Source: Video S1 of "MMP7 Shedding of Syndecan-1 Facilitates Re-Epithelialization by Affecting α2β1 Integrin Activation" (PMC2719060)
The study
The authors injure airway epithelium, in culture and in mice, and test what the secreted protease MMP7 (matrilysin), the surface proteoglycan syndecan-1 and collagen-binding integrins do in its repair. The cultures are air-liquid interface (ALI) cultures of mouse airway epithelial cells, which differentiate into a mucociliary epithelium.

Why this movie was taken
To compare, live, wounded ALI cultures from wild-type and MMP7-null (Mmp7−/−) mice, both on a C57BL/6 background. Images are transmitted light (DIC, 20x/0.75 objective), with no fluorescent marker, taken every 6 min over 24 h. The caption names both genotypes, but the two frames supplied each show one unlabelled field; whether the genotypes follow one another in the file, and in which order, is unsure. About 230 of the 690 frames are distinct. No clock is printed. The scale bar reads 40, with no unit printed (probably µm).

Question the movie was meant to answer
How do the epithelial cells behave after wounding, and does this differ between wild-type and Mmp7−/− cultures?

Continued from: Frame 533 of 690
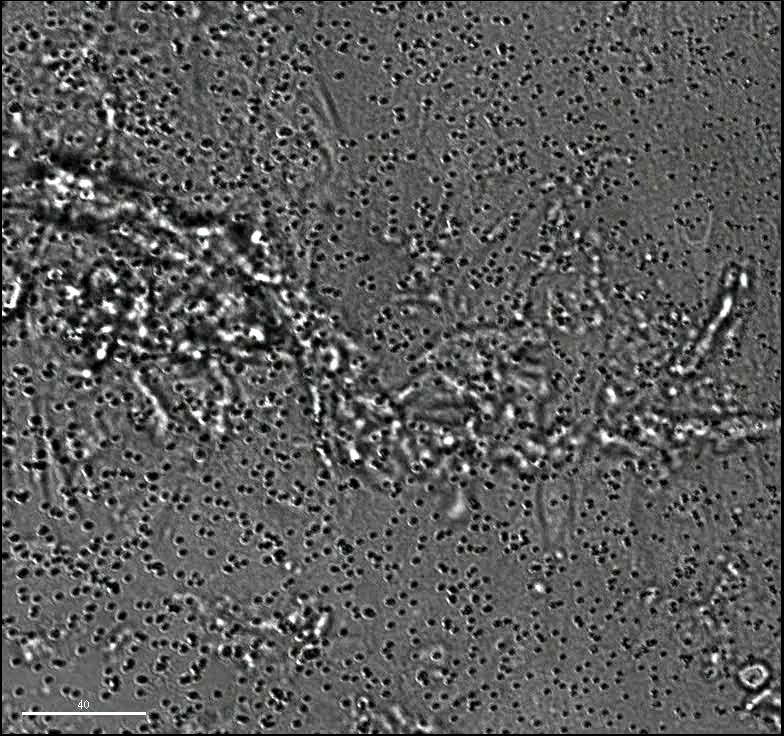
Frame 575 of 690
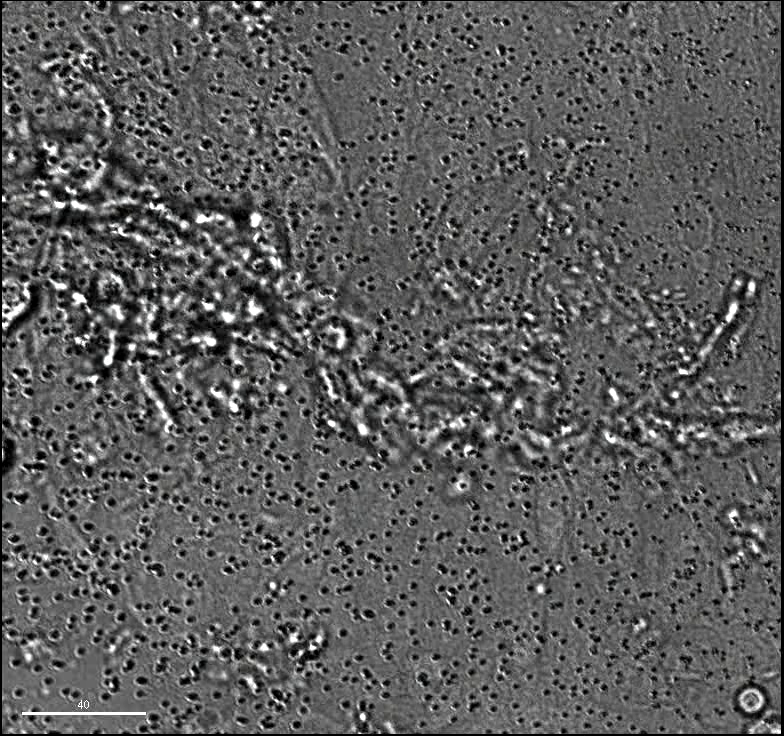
Part of the thick, loose layer has sprung back from the wound, probably because an attachment on its wound-facing side gave way. For most of this interval (nearly 1.5 h at 6 min per distinct image) the ridge beside the folds hardly moved. Then, at the very end, it retreated about 5–8 µm, together with the small bright body at its edge. The straight seam vanished as a round outline there sharpened, and the upper folds shifted back and opened into loops. The rod and rounded outline lower in the folds stayed put, so this was local recoil, or possibly an abrupt contraction. Either implies that the layer carried rearward tension as well as the wound-directed pull I stressed before.

The thin cells did not retreat with it. On the far flank, the rounded former lens-shaped cell advanced about 8 µm toward the wound, and the thin edge gained roughly 5–9 µm into the last bare corner beyond the folds. Their crawling therefore remains largely independent of the loose layer. The genotype remains unknown.

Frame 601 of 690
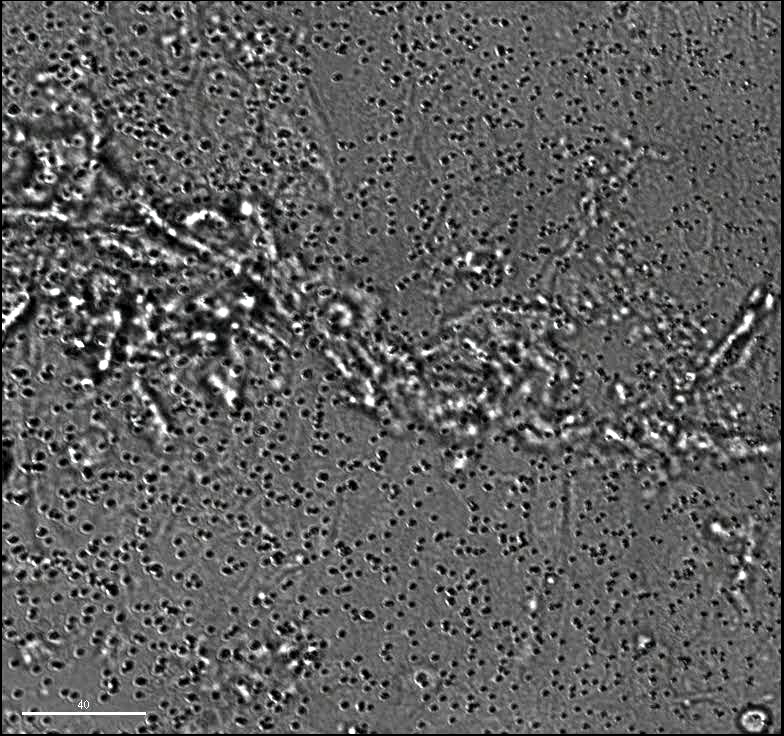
The loose layer has finished recoiling and is settling into a new balance of tension, while thin cells crawl on. The ridge beside the folds, its round outline and the bright body at its edge retreated another 6–8 µm. Most of this came within the first few images, followed by slow creep (about 50 min in all, at 6 min per distinct image). A fast retreat that decays fits elastic recoil of a viscous tissue after an attachment fails, though contraction could contribute. Strands in the upper folds gradually straightened and converged toward the ridge, so the load has probably shifted onto them; the lower rod and rounded outline held.

Thin tissue crept over most of the last bare corner beyond the folds, so almost no uncovered support remains in view. Behind that edge, the rounded cell on the far flank advanced about 5 µm steadily, and granules on the sheet about 4 µm, so followers still move wound-ward. Long lines pointing into the wound became clearer just ahead of the ridge, probably borders or ruffles of stretched flat cells. A granular strand behind the ridge shifted sideways, away from the folds, so movement there is no longer simply wound-directed.

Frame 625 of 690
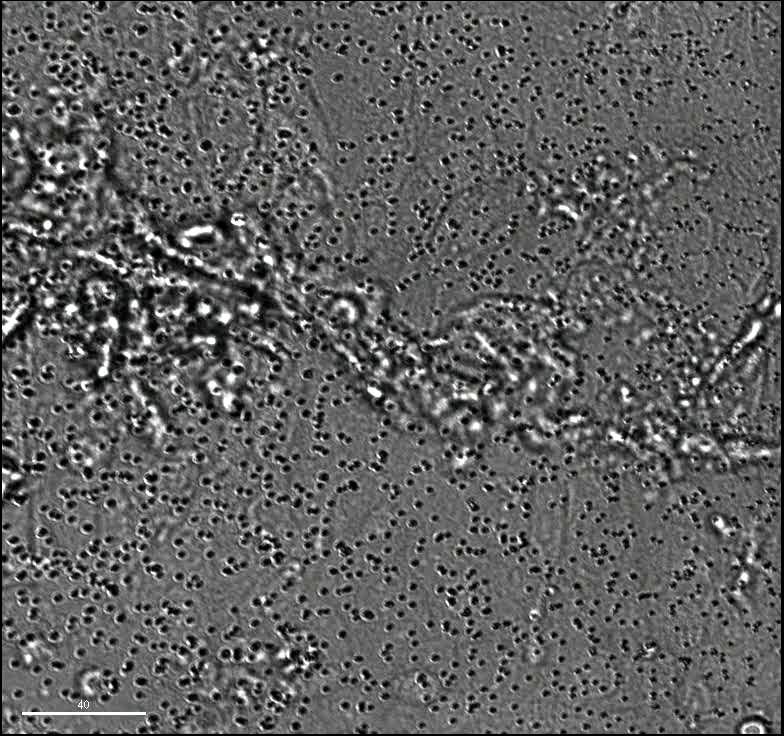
The thin epithelium, now lining almost all of the visible wound bed, keeps creeping while the loose layer rebalances again, this time well behind the ridge. The granular patch there ran back from the wound and away from the folds, covering about 30 µm if I followed the same material. Most of that came in the first 25 min of roughly 50 (at 6 min per distinct image); it then slowed and gathered against the granular strand. A quick, decaying retreat suits loose surface material, perhaps mucus or detached cells, pulled back by a released strand, so this patch does not report how the thin cells below it crawl.

The ridge's round outline held nearly still, so its recoil is spent. In the folds, the taut strand nearest the ridge's rear slackened, and a short arch drifted about 5 µm toward the wound. Granules on the thin sheet and the far-flank rounded cell gained only about 3–4 µm, slightly slower than before, so adhesions there still turn over. These are followers, because the leading edge at the centre and far flank is out of view. The genotype remains unknown.

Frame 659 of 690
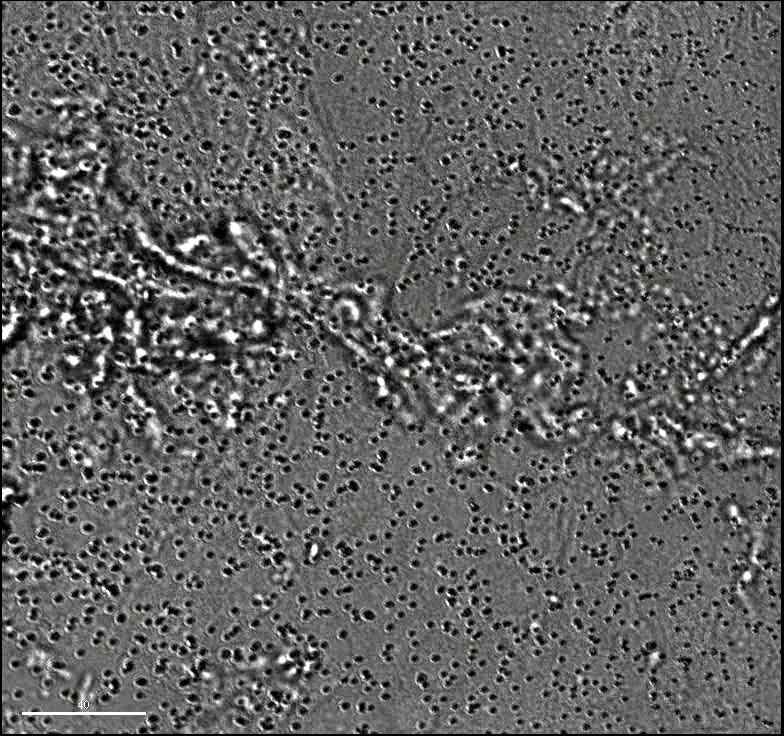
The loose layer is slackening and settling, while the thin epithelium below creeps on slowly. In the folds, the taut strand nearest the ridge bowed gradually into a curve, and the short rod behind it bent into an arch, then broke up by the end. Clumps on the wound side thinned, so the mass is probably relaxing as attachments fail, though lysis of damaged cells could contribute. The ridge's round outline held nearly still, and the bright body at its edge drew back only about 4 µm over roughly 70 min (at 6 min per distinct image).

Granules on the thin layer moved just 2–4 µm into the wound, continuing the slowing. The rounded far-flank cell left the field at its wound-side border, so its speed is no longer measurable. A bright body on that flank held still, then jumped about 6 µm sideways and rearward, suggesting loose, tethered material. No open wound edge remains in view to speak of, so this slowing concerns followers behind the front. It could mean weaker pulling, slower adhesion release, or a front that has met cells from the far side, which lies outside the field; MMP7 cannot be implicated.

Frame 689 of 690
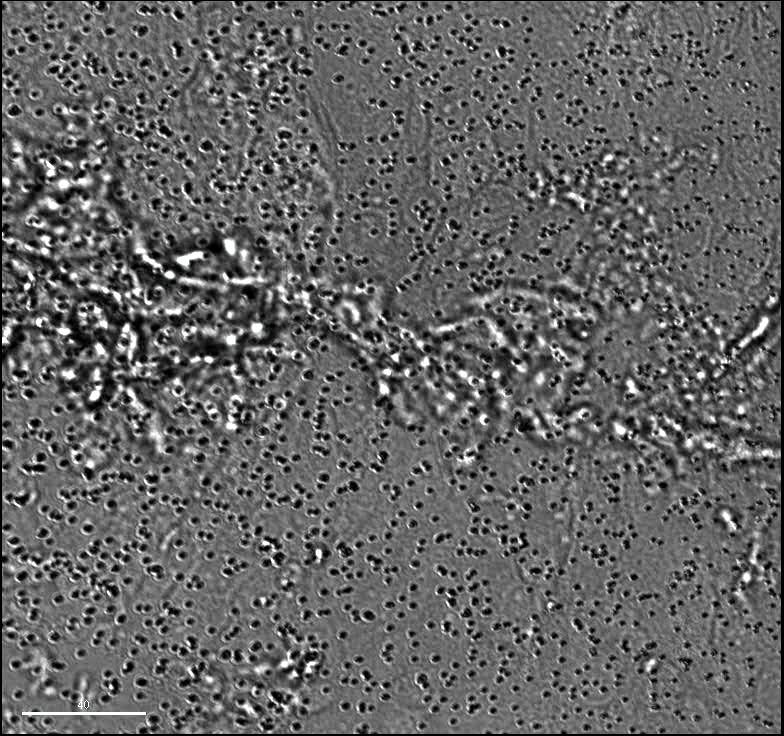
The loose layer is still relaxing. In the folds, the bright body that had trailed a strand toward the ridge lost that tail, and its compact head sank about 5 µm toward the wound, mostly in about 20 min of the hour (6 min per distinct image). The bowed strand on its wound side sagged the same way along its middle and flattened. A link between folds and ridge has probably failed or slackened, letting the folds settle onto the clumps. The ridge's round outline blurred in place, and its creases broke into granules, consistent with lost tension, or with breakdown of damaged tissue.

The thin epithelium shows little clear advance: granules riding on it gained only 1–2 µm. Its long, wound-directed lines ahead of the ridge persist, and similar faint lines are now clearer behind the ridge and folds, so flat, elongated cells probably lie on both sides, though focus could contribute.

The movie ends with one continuous field, about 23 h if timed correctly, and almost all of its bare support covered. It shows crawling beneath and beyond loose tissue, but the genotype remains unknown, so MMP7's effect cannot be judged here.

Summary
In wounded airway epithelium, edge cells flatten, extend lamellae over exposed matrix and crawl by making and releasing adhesions, pulling neighbours through junctions. Here (times assume 6 min per distinct image; distances are relative to the membrane pores, because the support itself drifted about 10 µm), a ragged margin faced mostly bare support at the start. By about 4 h (frame 125), the thick margin had moved roughly 20 µm. From about 7 h (frame 221) a thin, finely textured sheet ran ahead of it as a wedge, and between 7 and 14 h its centre and far flank advanced about 80 µm, averaging roughly 12 µm per hour. That edge left the view by about 15 h (frame 451). Beyond the folds the sheet trailed by about 6 h, then moved at a similar pace, and by about 20–21 h (frames 601–625) almost all the visible support was covered. I first read the thick material as following cells; it now looks like a loose, partly tethered layer over or among thin crawling cells. It lurched forward at about 13 h and recoiled near 19 h (frame 575), while the thin sheet kept spreading. The late slowing in my notes is that of cells behind the front, after the leading edge had mostly left the field.

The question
The movie answers the first half. After wounding, the epithelium flattens and closes almost all of the visible gap within about 20 h, apparently by lamella-driven crawling of flattened, connected cells. Frames 1, 125, 307 and 415 show the advance; by frame 575 bare support remains only in the corner beyond the folds, and by frame 625 even that is nearly covered. Without a membrane or actin marker, cell identities and individual lamellipodia are uncertain, and the opposite wound edge is never seen.

It does not answer whether Mmp7−/− cultures differ. One continuous, unlabelled field is followed throughout, with no second genotype to compare. Neither its pace, its late slowing nor its abrupt releases can be assigned to MMP7, syndecan-1 or integrins.

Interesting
1. Thick and thin tissue become mechanically uncoupled (frames 307–689): the thin edge advances through the thick layer's stall, lurch and recoil with little change of pace. Repair may rely on basal-like cells crawling beneath detached, differentiated cells or mucus. Fairly sure of uncoupling, unsure of identities. Test: keratin-5, acetylated-tubulin and mucin staining, confocal side views and mosaic membrane labels.

2. The thick layer lurches forward, then recoils (frames 391 and 575–601), and closure beyond the folds lags by about 6 h. Stored tension may be released as adhesions fail, and tethered debris may delay closure locally without preventing it. Fairly sure of the movements and the lag, less of the cause; contraction is possible, and the sheet was already tilted. Test: laser-cut strands, inhibit myosin, or rinse debris away and compare closure.

3. Long, wound-directed lines appear in thin tissue on both sides of the ridge late on (frames 575 and 689). They may be borders of elongated cells aligned by traction, or ruffles. Low confidence, because focus changes could contribute. Test: live actin and E-cadherin imaging with traction measurements, in both genotypes.

